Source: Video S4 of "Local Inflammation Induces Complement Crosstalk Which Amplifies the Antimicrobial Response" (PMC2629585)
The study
The authors mix bacteria with human serum from healthy volunteers or infected patients, or with buffer alone. They compare a "normal" condition (pH 7.4, 2.5 mM calcium) with an "infection-inflammation" condition (pH 6.5, 2 mM calcium), and ask how serum proteins of the complement system act on the bacteria.

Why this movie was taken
It is one of the serum-free buffer controls in a set of live bacterial killing movies. Pseudomonas aeruginosa strain PAO1 carrying a GFP plasmid (green, marks the bacteria) was mixed with TBS (25 mM Tris, 145 mM NaCl, 2.5 mM CaCl2, pH 7.4) without serum, and about 3 µl was viewed by fluorescence microscopy. There is a single panel, labelled as TBS buffer only (normal condition). The paper states one image every 15 s for 30 min, at 63×1.6 magnification; no clock is printed in the frames. Scale bar 20 µm.

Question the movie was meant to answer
Do the number, brightness or position of the fluorescent bacteria change over 30 min in this buffer without serum, and if so, how?

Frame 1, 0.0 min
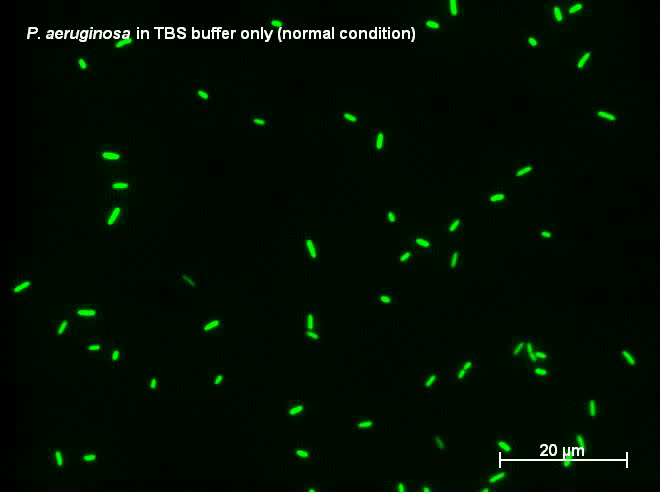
These are *Pseudomonas aeruginosa* PAO1 cells, Gram-negative rods that carry GFP as a soluble protein in the cytoplasm. The inner membrane, the thin peptidoglycan wall and the lipopolysaccharide-rich outer membrane hold that GFP in, so each cell's brightness reports how much GFP it made and whether the envelope has opened widely enough to lose a protein. In serum, complement can assemble membrane attack complexes on such bacteria. If the damage grows large enough in both membranes, GFP can leak out and the rod fades. GFP is a coarse test, however: in *E. coli* given human serum, cytosolic GFP stayed in while small DNA dyes entered through a damaged inner membrane (PMC6376327). Here there is no serum, so fading, loss or movement would have to come from the bacteria, the buffer or the imaging, including photobleaching. TBS at pH 7.4 supplies salt and calcium, which in Gram-negative bacteria helps bridge neighbouring lipopolysaccharides, but no carbon source, so little growth is expected.

At the start, the population looks largely intact: about 60 rods, including those cut by the edge of the view, are roughly 1.5 to 3 µm long and bright against a dark medium. Nearly all saturate the image, so their differences in GFP content and its distribution inside each cell cannot be read. Most lie singly, without large aggregates. One end-to-end pair with a narrow waist is probably a late division or newly separated daughters. Two cells are distinctly dimmer, perhaps through low GFP content, earlier leakage or lying out of focus. One frame cannot show whether cells are swimming or attached.

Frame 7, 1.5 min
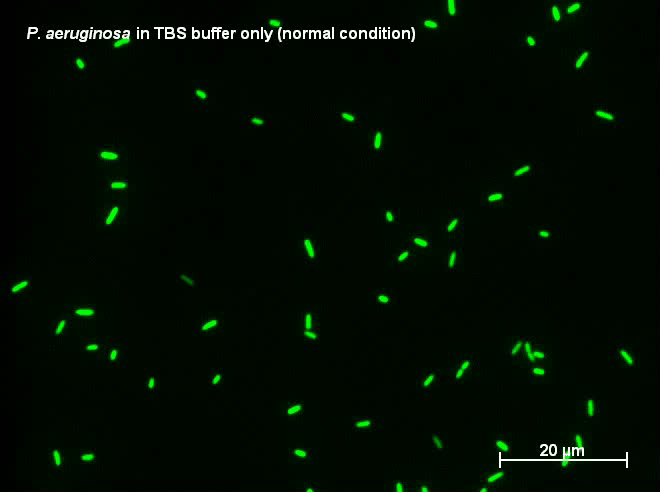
The bacteria are stuck in place, which answers the question the first frame left open. Every rod shifts by the same roughly 0.3 µm in the same direction, so the field is drifting and the cells are not swimming. A *Pseudomonas* cell driven by its flagellum typically covers tens of micrometres per second, and even a free, non-swimming rod would diffuse a few micrometres and tumble between images 15 s apart. These rods keep their spacing, so they are probably held against the glass. Pili, the flagellum, surface charge or the thin 3 µl film could each do this, and GFP alone cannot tell which.

One cell is held less firmly. The dimmest rod swings by about 25° at 0.8 min and is back at its first angle in the next image, while its neighbours hold theirs, so probably only part of it is bound.

The rods keep their GFP, with no clear fading or loss, so there is no sign of GFP leakage so far, although saturation could hide a small loss in most of them. The two dim cells remain visible, and the waisted pair has not separated, though 1.5 min is too short to judge division.

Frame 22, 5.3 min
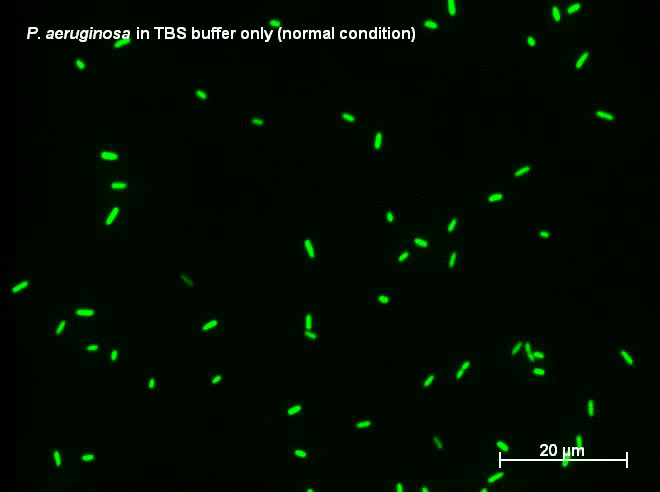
The bacteria are still holding their GFP, and the same population remains attached, with no rod lost or gained after almost 4 more minutes. Without serum, then, nothing here is making most cells lose their GFP. The waisted pair stays joined and no rod visibly lengthens, which fits cells in a buffer with no carbon source, though the interval is still short for judging growth.

The dimmest rod swings again: it lies nearly flat from 2.3 to 3.1 min and returns to its oblique angle by 3.3 min, while its neighbours keep theirs. It moves between two positions and does not leave, so it is loosely tethered and was so from the first minute.

A few rods have dimmed slightly and gradually, most clearly a small one in the upper part of the field, while keeping their outlines. Photobleaching should affect every cell, yet the faint rod near the lower edge, which is far from saturated, holds its signal, so a slight tilt or focus change in the few that dimmed is likelier. Slow leakage from a damaged cell could look similar. Loss through complement damage need not be abrupt: in the study's patient-serum movie (Video S1) individual rods lose most of their fluorescence over roughly ten minutes. Nothing comparable is under way here.

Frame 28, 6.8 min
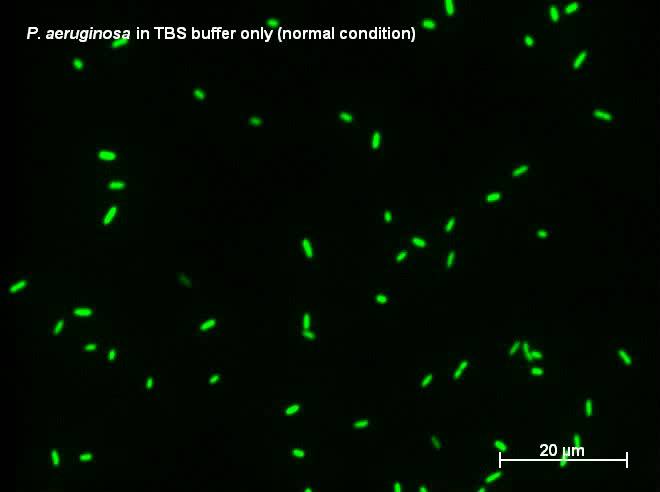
The bacteria remain attached and keep their GFP, so another 1.5 min in buffer without serum has caused no detectable GFP loss. The same rods are present, sharing another drift of about 0.3 µm while keeping their spacing and angles.

Rods across the field now look softer and broader at their edges, and the dimmest cell, left of centre, has become fainter and more diffuse. The softening is gradual and shared by separate cells, and each rod's summed signal stays about the same while it spreads out, so the focal plane has probably drifted off the glass surface. Focus drift also fits the small upper rod, whose centre fades further while its total changes little. Bleaching would dim rods without blurring them. Leakage would be expected to begin at different times in different cells, and no bright rod empties; for the already dim cell I cannot exclude it.

The waisted pair stays joined. Its waist looks shallower, but blur explains that better than any change in division.

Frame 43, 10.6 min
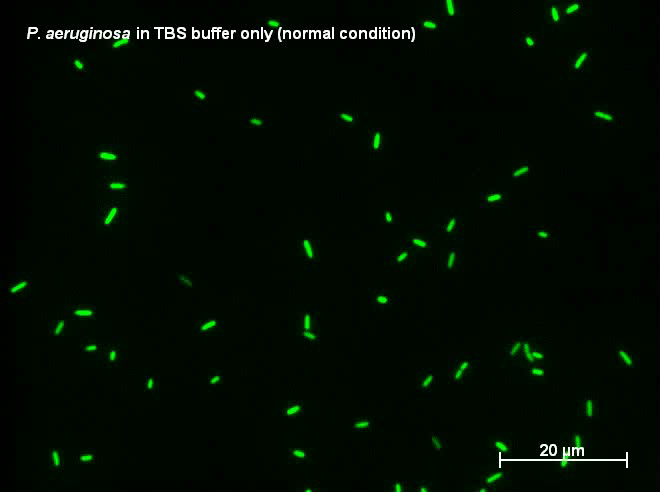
The bacteria still hold their GFP after more than 10 minutes without serum, and the same rods remain attached with no loss, arrivals or measurable elongation. Between the images at 6.8 and 7.1 min all the rods sharpen together, and in the same 15 s nearly all of them, bright and faint alike, drop by about 17% in summed signal. They then stay almost level. Separate cells cannot lose the same fraction of their GFP at the same moment by leakage, and bleaching would not come as one step, so the imaging probably changed: the sample was refocused, and the illumination or exposure was lowered with it. Swelling would not reverse across the whole population that fast either.

The dimmest cell regains a defined rod outline, so it still holds some GFP. It swings repeatedly, by 30 to 40°: nearly flat from 8.1 to 9.1 min, oblique at 9.3, flat at 9.6 and oblique again by 9.8 and at 10.6 min, while its neighbours stay fixed. The swing turns about a point much nearer one end of the rod than its middle, so it is probably held near that end and rocked by Brownian motion.

The waist of the joined pair is distinct again, confirming that blur had hidden it; the two halves have not moved apart.

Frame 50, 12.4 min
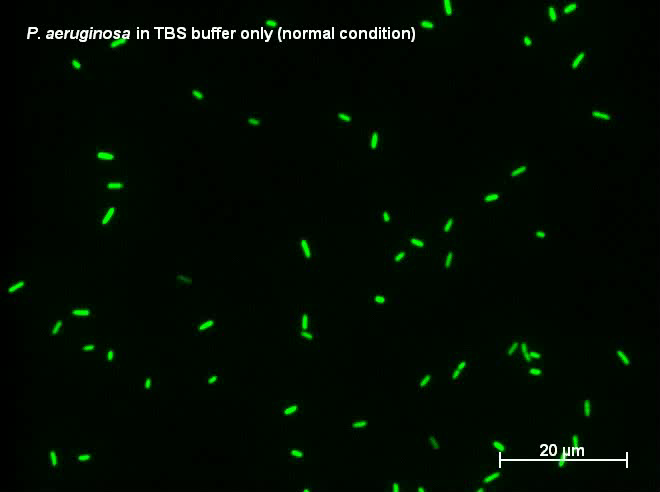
The bacteria are still intact and attached after more than 12 minutes without serum. The same rods keep their GFP, lengths and spacing, and the field as a whole has drifted by about 0.4 µm. The waisted pair remains joined.

The one cell moving on its own is the dimmest rod, left of centre. It lies obliquely at 10.6 min, is nearly horizontal at 11.6, oblique again at 11.8, then flatter at 12.1 and 12.4, while its neighbours hold their angles. This repeated back-and-forth supports the loose, probably single-point attachment suggested earlier. A cell tethered by a turning flagellum should appear at all angles, even in sparse images, whereas this one stays within a few tens of degrees, so Brownian rocking fits better. Its faintness may partly reflect lying slightly above the focal plane, but low GFP or earlier leakage remains possible. The second dim rod, near the lower edge, holds its angle, so dimness alone does not mean loose attachment.

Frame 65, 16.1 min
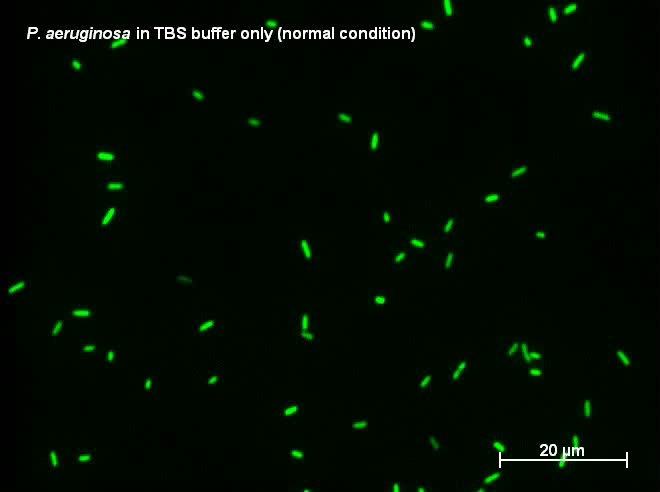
The bacteria are still attached and still hold their GFP just past the halfway point, so the buffer alone is not visibly making them lose it. The same rods are present, with no measurable growth, and the waisted pair has not separated.

The rods, including those in the loose group at lower right and several near the centre, have dimmed by only about 5%. A dip nearly as large around 10 min had recovered by 12.4 min, so this is within the movie's own slow wavering and is weak evidence for bleaching or leakage. By 16.1 min edges soften again and the pair's waist looks shallower, as in the earlier focus drift. One short rod near the centre goes against the trend, growing slightly brighter since the drop at 7.1 min while its neighbours do not; it is close to saturation, so the true gain is uncertain.

The dimmest rod still rocks: nearly flat at 14.1 min, oblique at 14.9 and flatter again by 15.6. It therefore remains loosely held, without detaching.

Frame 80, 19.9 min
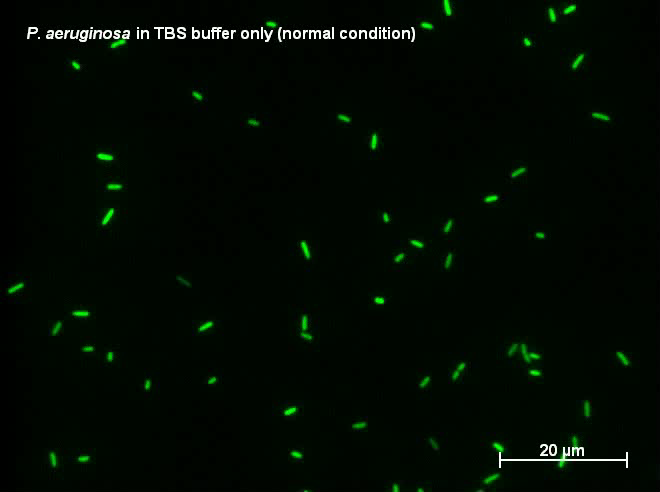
The bacteria remain attached and keep their GFP to almost 20 minutes, so buffer without serum still causes no visible GFP loss from individual cells. No rod is lost, gained, emptied or measurably lengthened. The waisted pair's constriction is clear again by 18.2 min, confirming that blur had hidden it, and its halves have not moved apart.

The rods are dimmer than at 16.1 min because of one event: between 16.4 and 16.6 min the whole population, including the loose group at lower right and the faint rod near the lower edge, drops together by about 19%, and it then stays nearly level to 19.9 min. This repeats the step at 7.1 min. A change in illumination or exposure fits a single shared step far better than photobleaching, which is gradual, or leakage, which would not be synchronous. The short rod near the centre steps down too, but remains brighter relative to its neighbours than at the start.

The dimmest rod swings to oblique at 16.4 min, is nearly flat at 16.6 and oblique again by 16.9, then stays close to that angle to 19.9 min, apart from a brief partial swing near 17.9. It remains loosely tethered but now moves less often.

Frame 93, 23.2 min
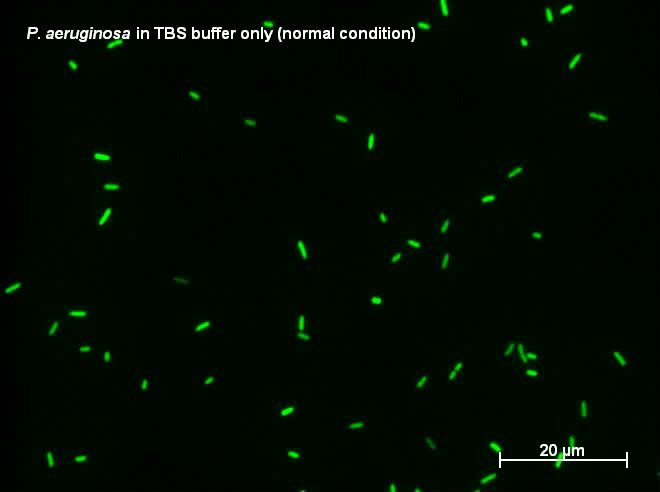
The bacteria still hold their GFP and stay attached after 23 minutes without serum. The same rods share a drift of about 0.5 µm, and none empties, leaves or visibly lengthens. This is now long enough to say something about growth: in rich, warm medium, *P. aeruginosa* can double in about half an hour, so growing rods should be clearly longer by now. These cells are therefore probably not growing appreciably, as expected without a carbon source, though the temperature is not given. The waisted pair also remains joined.

The rods, including the loose group at lower right, do not dim over this interval and even recover slightly as their edges sharpen. That level signal argues against continuing leakage and against appreciable photobleaching, and it supports a change in illumination or exposure as the cause of the drop at 16.6 min.

The dimmest rod swings from oblique to nearly flat between 20.7 and 20.9 min, tips back once at 21.4 min, and lies nearly flat from 21.7 min on, again within its usual range, so its loose tether still holds.

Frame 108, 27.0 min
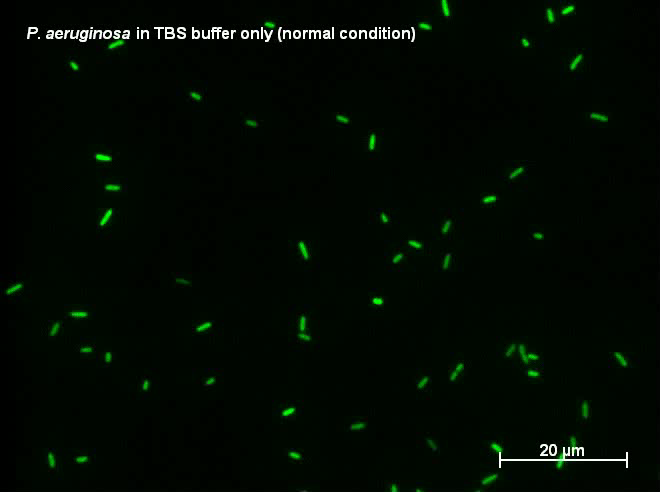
The bacteria still keep their GFP and their grip on the surface at 27 minutes without serum, and the same rods are present with no measurable growth. Between 23.4 and 23.7 min the rods dim together by about 20% and soften in the same 15 s. They stay soft to about 25.7 min, then sharpen and partly brighten again by 26.2 to 27.0 min. GFP lost through a breached envelope would not return, and cells without a carbon source are unlikely to replace it this fast, so the blur and the reversible part are best explained by focus drift.

The recovery is incomplete: most rods, including the loose group at lower right, end about 18% dimmer than at 23.2 min although their edges are crisp again. This lasting loss arrived in the one shared step, the third of its kind. The step at 7.1 min came with sharpening and this one with blurring, so focus alone does not explain both; lowered illumination or exposure probably does. Neither photobleaching nor leakage would produce one step shared by separate cells.

The waisted pair blurs and then shows its constriction again, still joined. The dimmest rod stays nearly flat, with no clear swing this time, so its loose tether still holds.

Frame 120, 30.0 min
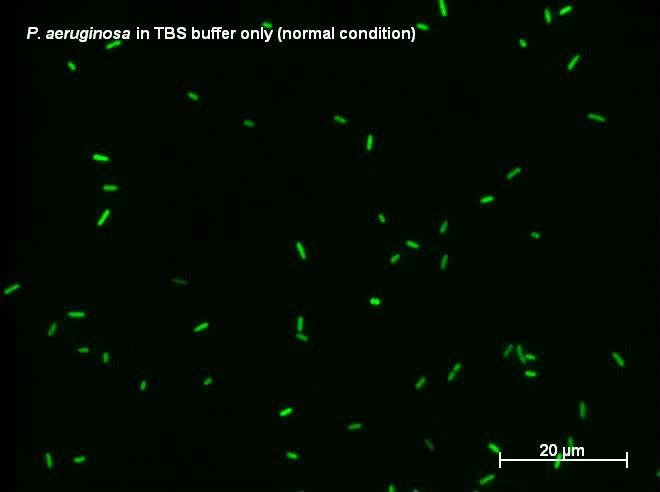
The bacteria finish 30 minutes in serum-free buffer still attached and holding their GFP. The rods keep their lengths, angles and spacing under a shared drift of about 0.4 µm, which carries one rod at the lower edge out of view and brings part of another in at the right edge; neither is a true loss or arrival. The waisted pair remains joined, and the dimmest rod stays nearly flat on its loose tether.

The rods, including the loose group at lower right, stay level in brightness over these last three minutes, so neither leakage nor bleaching is visible. Over the whole movie the typical rod ends at about 55% of its starting signal, and the three shared steps near 7.1, 16.6 and 23.7 min account for essentially all of that. The exception is a short bright rod near the centre, which ends close to its starting brightness. It rises slightly between the steps, and its length and outline barely change; ongoing GFP production or maturation, or a change in its internal pH, could do this, and I am guessing.

Number and attachment therefore hold steady, and the brightness loss looks imposed by the imaging. A near-total, cell-by-cell fading in serum would need a cause beyond this buffer. Retained GFP rules out large breaches in most cells, but not finer membrane damage, and it does not prove that every cell is viable.

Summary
*P. aeruginosa* holds cytoplasmic GFP behind two membranes and a thin peptidoglycan wall, so retained fluorescence reports an envelope without large breaches. Without serum, about 60 rods kept that signal for 30 minutes. They were evidently fixed to the surface: apart from one rocking cell, they kept their spacing and angles while the whole field drifted together, back and forth, for a net 1.6 µm. No rod emptied, detached or measurably lengthened, and a waisted pair stayed joined, consistent with little growth in buffer without a carbon source. Rods softened together near 6.8, 16.1 and 23.7 to 25.7 min and then sharpened, which fits focus drift. Brightness fell in three steps, near 7.1, 16.6 and 23.7 min, each about 17 to 20%, completed between two images and shared by nearly all rods; between them it stayed almost level. Changed illumination or exposure fits this better than leakage or bleaching. The dimmest rod swung between two angles from the first minute until 21.7 min, turning about a point near one end, then lay nearly flat.

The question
The movie answers clearly for number and position, and largely for brightness. The same rods are present throughout; their only common movement is field drift, which carries one rod out at the lower edge and brings another in at the right edge, first glimpsed at 23.4 min. One dim rod changes angle (compare 0.0, 0.8, 8.8 and 23.2 min). Brightness ends at about 55% of its starting value in the typical rod, and the three shared steps account for essentially all of it (compare 6.8 with 7.1, 16.4 with 16.6, and 23.4 with 23.7 min). The setting that changed is not recorded, and saturation may hide slow loss in bright rods, but the unsaturated faint rod near the lower edge shows the same steps and little fading between them. For comparison, total fluorescence in the study's patient-serum movie (Video S1, infection-inflammation condition) falls to about 1% in 30 min, each rod fading over roughly ten minutes; exposures may differ. Retained GFP does not prove viability: in *E. coli*, serum opened the inner membrane to small dyes while cytosolic GFP stayed in (PMC6376327).

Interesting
1. The rods are immobile although this species can swim. Pili, the flagellum, surface charge or a thin liquid film could hold them. I am confident of the immobility, not its cause. In antibody-tethering experiments, most wild-type cells that were still spinning stopped within minutes and lay down along their long axis (PMC6855561); the dimmest rod, which swings often, then less, then rests, may be making a similar second contact. Compare *pilA* and *fliC* mutants on treated and untreated glass, in a deeper chamber.

2. Two rods are much dimmer from the start but keep their outlines. They could carry fewer plasmids, express less GFP, have leaked earlier or, for the rocking one, lie slightly above focus. The difference is clear; its origin is uncertain. Use a chromosomal GFP strain, a membrane-impermeant DNA dye and z-stacks.

3. One short rod near the centre ends close to its starting brightness while the others fall to about half, and it rises slightly between the shared steps. Some rods that began more saturated still fell clearly, so saturation alone does not explain it. It may still be making or maturing GFP, or its internal pH may have changed. I am fairly sure of the difference and unsure of the cause. Repeat at lower exposure, with and without a protein-synthesis inhibitor, and with a ratiometric pH reporter.

